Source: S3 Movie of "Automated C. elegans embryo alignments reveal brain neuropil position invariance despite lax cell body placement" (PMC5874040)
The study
The authors write software that registers 4D recordings of different embryos to one reference embryo in time, size, position and rotation, and use it to compare early assembly of the nerve ring, the brain neuropil, between animals.

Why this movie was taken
It is an example of a test embryo after computational alignment to the reference. Both appear to be wild-type strain OS10584, recorded by light-sheet microscopy at 20°C. Green is the reference and red the test embryo; yellow means overlap. The colours denote embryos, not two reporters: the signal appears to be GFP in both (the caption does not say), from unc-130p::NLS::GFP (anterior nuclei and four posterior nuclei; used for alignment) and ceh-17::GFP (cell bodies and processes of sublateral neurons, ALA and a few others; not used for alignment). Single panel, anterior to the right by the paper's convention. Frames are 2 min apart, printed clock 320 to 454 min (T20 to T87; clock zero not stated). Scale bar 10 µm.

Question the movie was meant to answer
How do the labelled nuclei, cell bodies and processes of the two embryos compare in position over time?

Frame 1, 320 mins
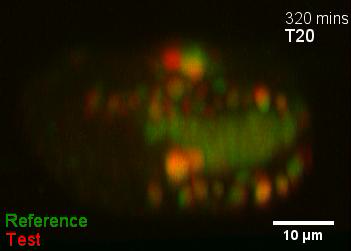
Two wild-type *C. elegans* embryos, each building its own head and nervous system, are superimposed here, so shared signal means matching position, not co-expression. unc-130p::NLS::GFP concentrates in nuclei, mostly anterior, while ceh-17::GFP fills the cell bodies and processes of sublateral neurons, ALA and a few others. In other work, sublateral neurons are among the early axons of the nerve ring, the neuropil that encircles the pharynx and on which later axons build. Because *C. elegans* lineages are nearly invariant, corresponding cells should settle in similar places; the overlay asks how closely they do so, and whether their processes grow alike.

At 320 min, the labelled cells are already arranged as a head, before any distinct process can be seen. Small nuclei flank a broad, diffuse central domain in the anterior half, probably the developing pharynx region, although out-of-focus or background fluorescence could contribute. Larger bright bodies lie near mid-embryo on both sides; some may be ceh-17 cell bodies, but shape alone cannot identify them. Many pairs coincide or sit slightly apart, whereas one bright test-embryo body lies just posterior to an overlapping one. That mismatch could reflect different cell positions, timing, expression or residual misalignment.

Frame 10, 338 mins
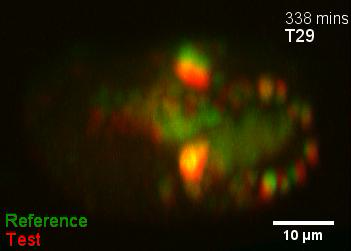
The test embryo's brightest cells are packing into tighter groups on the two sides of the head, where the reference already shows one main body per side. On one side, the test embryo's trailing body closes on its anterior neighbour by about 328 min; on the other, two adjoining test bodies become one compact mass that overlaps the brightening reference body. Probably the cells migrate and are carried by surrounding tissue, although bodies at different depths could also appear to merge. Two bodies per side would fit the SIA sublateral neurons, but this is a guess.

The earlier posterior mismatch has largely closed, but on that side the reference body now sits about 2 µm farther from the midline than its test counterpart, while across the midline the two agree within about 0.5 µm. The embryos therefore still differ in local position or timing, or alignment is imperfect.

Small anterior nuclei remain arrayed around the head tip. The probable pharynx signal dims slightly as labelled tissue between the bright groups brightens in both embryos, with the most distinct bodies in the reference, perhaps through movement or rising expression. No process is yet clearly resolved.

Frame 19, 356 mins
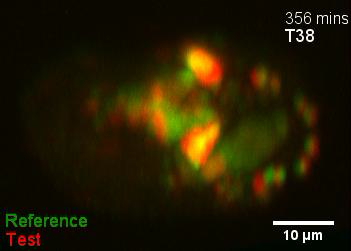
One labelled group is now polarising toward the midline, either as a first step of neurite outgrowth or as one of its cells is drawn out. Its rounded, compact mass becomes a wedge with a tapered anterior, medial tip. A small tip appears in the reference by 344 min and is clear at 350-352; by 356 min both embryos share it. If these are ceh-17 neurons, the tip could be an early axon heading for the nerve ring, but a stretched cell body, or a neighbour moving against it, would look similar.

The group also shifts about 2 µm toward the midline, gradually from about 340 min. In the reference the rest of the embryo hardly moves, so this is local cell movement. The whole test embryo shifts about 1.5 µm the same way, which explains most of its share and the small outward shift of its opposite group; that group also moves forward, probably no more than 1-2 µm.

The mismatch across the midline is partly registration jitter, because all the brightest test cells jump sideways by about 1 µm at 350 min and return by 352. Near the midline behind the wedge, two test bodies brighten out of a faint streak from about 348 min, a likely sign of rising expression in differentiating neurons. A dim body shared by both embryos emerges beside the wedge, while the probable pharynx domain becomes more sharply bounded.

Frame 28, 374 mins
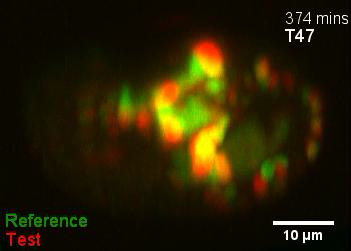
The tapered group is lengthening at its medial end, which may be a growing neurite or a second cell being drawn out. The reference tip advances about 2 µm forward and slightly less toward the midline, the test tip about 1 µm, while the opposite edge of the group spreads outward, partly because a dim neighbour brightens against it. Reference signal leads at the tip and still dominates there at 374 min, so the test extension may be shorter or slightly offset. In the separate recording of the reference embryo, an elongated body lies beside the rounded cell at this time, so a neurite is not the safest reading.

Behind it, the midline streak of the test embryo resolves into two bodies that are already bright by about 360 min. The reference fills the same place with a broader, curved patch that becomes two bright parts only by about 372 min. Rising GFP expression in differentiating neurons is a likely cause in both; the reference may run some 10 min later, although the two embryos' display brightness cannot be compared exactly.

Opposite the wedge, a small reference spot separates medially from the bright group, perhaps a process tip or another cell. There the test body drifts about 1 µm outward while the reference signal spreads inward, so the embryos do not share one lateral movement.

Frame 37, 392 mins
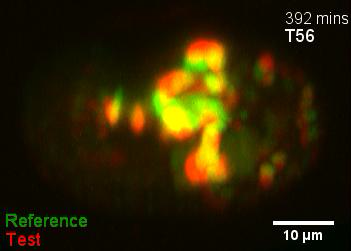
The drawn-out part of the lateral group narrows into a shaft between the group and the central midline region, now in both embryos. The shaft thins from about 4 to 2.5 µm while the group's outer edge moves only about 1 µm farther from the midline, so narrowing and stretching between two ends explain it better than a body migrating away. At 2.5 µm it is too thick for a single axon; it could be a bundle or a cell body being drawn out. In the separate recording of the reference, an elongated body with its own outline lies above the rounded cell by 380-386 min, which favours a cell. Retrograde extension, in which a cell body moves off and lays down its axon behind it, is known for AVB and RIV in the same embryo (PMC5253673), but this movie cannot show it. A rounded, reference-rich tip at 376-380 min could be the leading end of that cell or a growth cone.

By 392 min the shaft meets a curved central band, strongest in the reference, that reaches back to the midline pair. They may be meeting near the early nerve ring, though overlapping depths could mimic contact.

Across the midline, test signal joins the formerly reference-only medial spot, so this structure is shared. The lateral group there broadens into two adjoining bodies, more likely neighbours separating than a division. Behind the head, two labelled bodies, possibly posterior unc-130 nuclei, spread from about 3 to 4.4 µm apart in the test and 2.5 to 3.8 µm in the reference.

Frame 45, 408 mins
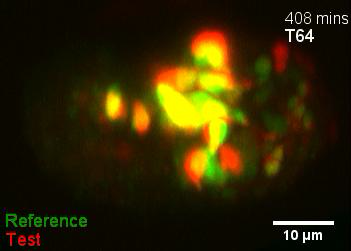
The drawn-out structure is separating from the lateral cell group, keeping only a thinning link. By 406-408 min it is a teardrop in both embryos, about 3 µm wide near the midline and tapering back to the group. This favours a cell body moving medially and trailing a tail: in the separate recording of the reference embryo it is a smooth oval about 3.5 by 5 µm, similar to neighbouring cell bodies. A large growth cone or bundled processes cannot be excluded. In the test, the group left behind opens into two bodies about 6 µm apart, while the reference keeps one broad body lying between them, so neighbouring cells are probably rearranging, with the test ahead.

The midline pair and curved band become one oblique, strongly overlapping structure. Brighter GFP and fibres filling in could both contribute, though saturation may hide boundaries. A thin seam still separates it from the teardrop, so contact remains unproven.

Fine projections now point forward from the central structures, possibly new processes. In the anterior head, one test nucleus moves ahead of its likely reference counterpart from about 400 min. The whole test embryo also jumps more than 1 µm forward and sideways between 406 and 408 min, which brings the posterior nuclei into register but adds to this anterior mismatch.

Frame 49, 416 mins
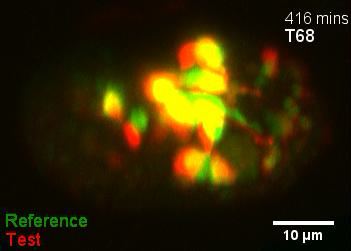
A labelled cell near the presumed nerve ring is probably extending a forward process. The stub of 408 min becomes a fine oblique line by 410-412 min. At 416 min it spans roughly 8-9 µm in the test embryo, reaching the anterior nuclei, while the reference signal covers only the first 5-6 µm. It could be a growing neurite, or an existing one brightening; its cell of origin is unresolved. A fainter, shorter test strand also points forward on the other side.

The seam between teardrop and central structure is now lost. The two probably adjoin, but saturation and overlapping depths mean this does not prove contact. A thin link still ties the teardrop to its lateral group, where the reference now also opens into two bodies.

Between 414 and 416 min, test bodies in both lateral groups, the anterior head and both posterior nuclei shift backward together, mostly by about 1 µm and by 2.5 µm for one lateral body, while the reference stays still. This largely undoes the forward jump of 406-408 min. Such back-and-forth movement of a whole embryo suggests registration error or twitching, which in other recordings starts about 430 min after fertilization (PMC8843091), rather than independent migration. It narrows the anterior mismatch. The nearer posterior test nucleus has also been moving off its reference counterpart since about 412 min.

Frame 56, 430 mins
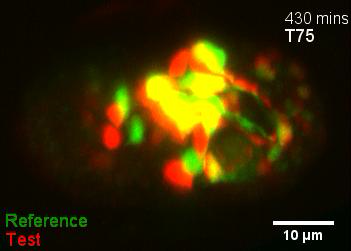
A second forward process has appeared, on the other side of the head. In the test it lengthens visibly from about 3 µm at 416-420 min to 6-7 µm at 426-430, heading for the anterior nuclei; the reference shows only its first 4-5 µm. The first process persists, and by 430 min reference signal has filled almost its whole length, so both embryos share it, the reference later. Between the ends of the two processes, one anterior cell begins to brighten in both embryos, perhaps as its own expression rises or as GFP-filled endings gather on it. In the same embryo, other work describes sensory dendrites whose tips are first carried forward by the skin while the cell bodies stay, then held while the bodies move back (PMC6400498). These processes could be such dendrites or axons; the hidden bases leave this open.

The two posterior nuclei are exchanging order in the test embryo: the nearer one moves back about 3.5 µm and passes its partner at about 427 min, while the partner hardly moves along the axis. In the reference, the nearer nucleus so far shifts mainly sideways, and its partner moves about 2 µm forward, so the same exchange may be starting there. Test bodies in one lateral group also trail backward by 1-2 µm, and the link to the teardrop there pulls clear of its reference counterpart. The whole test embryo drifts back by less than 1 µm, so most of these differences are local.

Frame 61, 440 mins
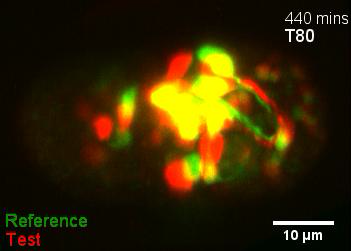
The two forward processes are becoming shared features of both embryos, with the reference catching up. The first is continuous in the reference by about 434 min. The second reaches the anterior cell in the test by about 438 min, but its bright part in the reference covers only about 7-8 of roughly 10 µm at 440. A dim thread already ran ahead of that bright part in the reference's own recording at 426-432 min, which favours filling or thickening of an existing neurite over a tip still advancing. The anterior cell where the routes converge brightens strongly in both embryos. The lateral cell body near one base shifts forward about 1.5 µm, so this interval gives little support for stretching by backward-moving cell bodies.

The test link between the central mass and the opposite lateral group broadens and, by 438-440 min, shows two side-by-side strands or narrow bodies split by a seam. The front cell of that group becomes continuous with it and may be drawn toward the midline. In the reference this cell instead stays beside its neighbour, with only a thin thread to the central mass.

Behind the head, the reference nuclei now exchange order as the test pair did about 12 min earlier: the nearer one moves back about 2 µm, dims, and draws level with its partner by 438-440 min. The test pair keeps separating, to about 3.5 µm along the axis. The same rearrangement in the same order suggests a reproducible cell movement that runs later in the reference.

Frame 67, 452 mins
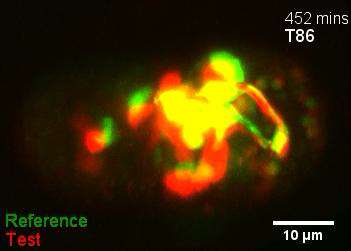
The labelled posterior pair, possibly unc-130 nuclei, is spreading along the body axis in both embryos after exchanging order. The nearer nucleus moves about 2 µm forward, its test part almost touching the central mass, while its partner drifts back and, in the reference, brightens again; axial spacing rises from about 3.5 to 7.5 µm in the test and from near 0 to 5 µm in the reference. This supports real cell rearrangement, with the reference lagging.

In the test head, bodies on one side shift medially while those opposite shift outward, but most move by the same 1-1.5 µm in one direction, largely in one jump at 450-452 min. A sideways shift of the whole embryo, or its alignment, explains this; rolling is possible but not needed. One rear lateral test body is the exception, moving about 3 µm medially, so it probably slides toward the central mass. The two side-by-side links become one broad band by about 448-452 min, joining the central mass to the lateral group, and a dimmer bulge of the central mass reaches toward the same group farther back.

The forward processes persist. In the reference the second one now fills to the anterior cell by about 450 min, and one route overlaps more closely between embryos. The anterior cell where both routes end is now among the brightest bodies in the head, so its labelling, like the routes, is reproducible.

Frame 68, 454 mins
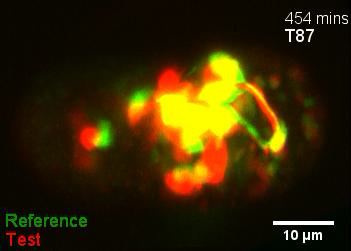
Little changes in the last two minutes, but the test embryo's broad lateral connection looks more like a cell body than a bundle of fibres. It is a smooth, elongated body about 4 µm wide and at least 7 µm long between the central mass and the lateral group, with a narrow waist toward the group's rounded bodies that was already there at 452 min. Its size weakens my earlier reading of the link as fibres; it may be the group's front cell drawn toward the midline. The reference shows no equivalent and still keeps two bodies at the lateral position.

Elsewhere the arrangement holds. Both forward processes keep their routes to the bright anterior cell. The whole test embryo moves back by about 0.4 µm, reversing part of the previous sideways jump and slightly improving overlap in the head. Behind the head, the farther test nucleus moves back nearly 1 µm, partly with this shift, and its reference counterpart becomes rounder and brighter.

By the end, the embryos share the central mass, the process routes and the anterior cell where these end, but lateral and posterior cells still differ, through timing, residual misalignment or individual variation.

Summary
Two wild-type embryos build their head nervous systems by bringing GFP-labelled cells together near the presumed nerve ring and adding processes. At 320 min, small nuclei, probably unc-130p::NLS::GFP, outline the head, and larger bodies lie on both sides without resolved processes. One lateral group tapers toward the midline from 344-352 min. By 392 min it is joined to the centre by a shaft about 2.5 µm thick, and by 408 min a teardrop has nearly separated from it, so a cell body moving medially is more likely than a single neurite. A midline pair brightens, in the test by about 360 min and in the reference by about 372, and merges into a shared central mass by 408-416 min, where saturation hides the boundaries. Fine forward processes appear in the test from about 410 min on one side and 416-426 min on the other. They fill later in the reference (about 434 and 450 min) and converge on one anterior cell that brightens strongly in both from about 426 min. Two posterior nuclei exchange order along the axis, at about 427 min in the test and 439 min in the reference, and then spread apart.

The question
The movie answers this partly. After alignment, the labelled cells share one overall plan, with many counterparts within a few micrometres. Agreement is best in the central mass (408-454 min), where saturation exaggerates it, and in the forward routes and their anterior cell (440-454 min). Agreement is poorer in lateral bodies, anterior nuclei (408 min) and posterior nuclei (414-454 min). Part of the mismatch is timing: the midline pair, both forward processes and the posterior exchange all run roughly 10-15 min later in the reference. Display brightness could affect the first two but not the exchange, and the earlier wedge tip instead led in the reference, so the lag is not uniform. Another part is whole-embryo movement or alignment jitter, because the test sometimes jumps by about 1 µm and returns (350, 408, 416 min). A single flattened view of one pair, without cell identities, cannot separate the rest from individual variation or show how much alignment helped.

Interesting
1. The forward processes converge on one brightening anterior cell. They could be dendrites attached there or axons stopping at a target. Confidence is high for the convergence, low for the cause, because cell bodies gave little support for backward stretching. Single-cell labelling with a dendrite-tip marker, then cutting the tip by laser, would test this.

2. The teardrop leaves its lateral group along a thinning link (400-416 min). It is probably a cell body moving medially with a trailing tail; in the reference's own recording it is a smooth oval about 3.5 by 5 µm. Confidence is moderate. A nuclear marker resolved in depth would show whether a nucleus travels with it.

3. The posterior nuclei exchange order and then spread, about 12 min apart in the two embryos. Confidence is good for the sequence in this pair, low for whether the delay is timing or variation. Tracing these nuclei in 3D in more embryos, scored against several other events, would tell.

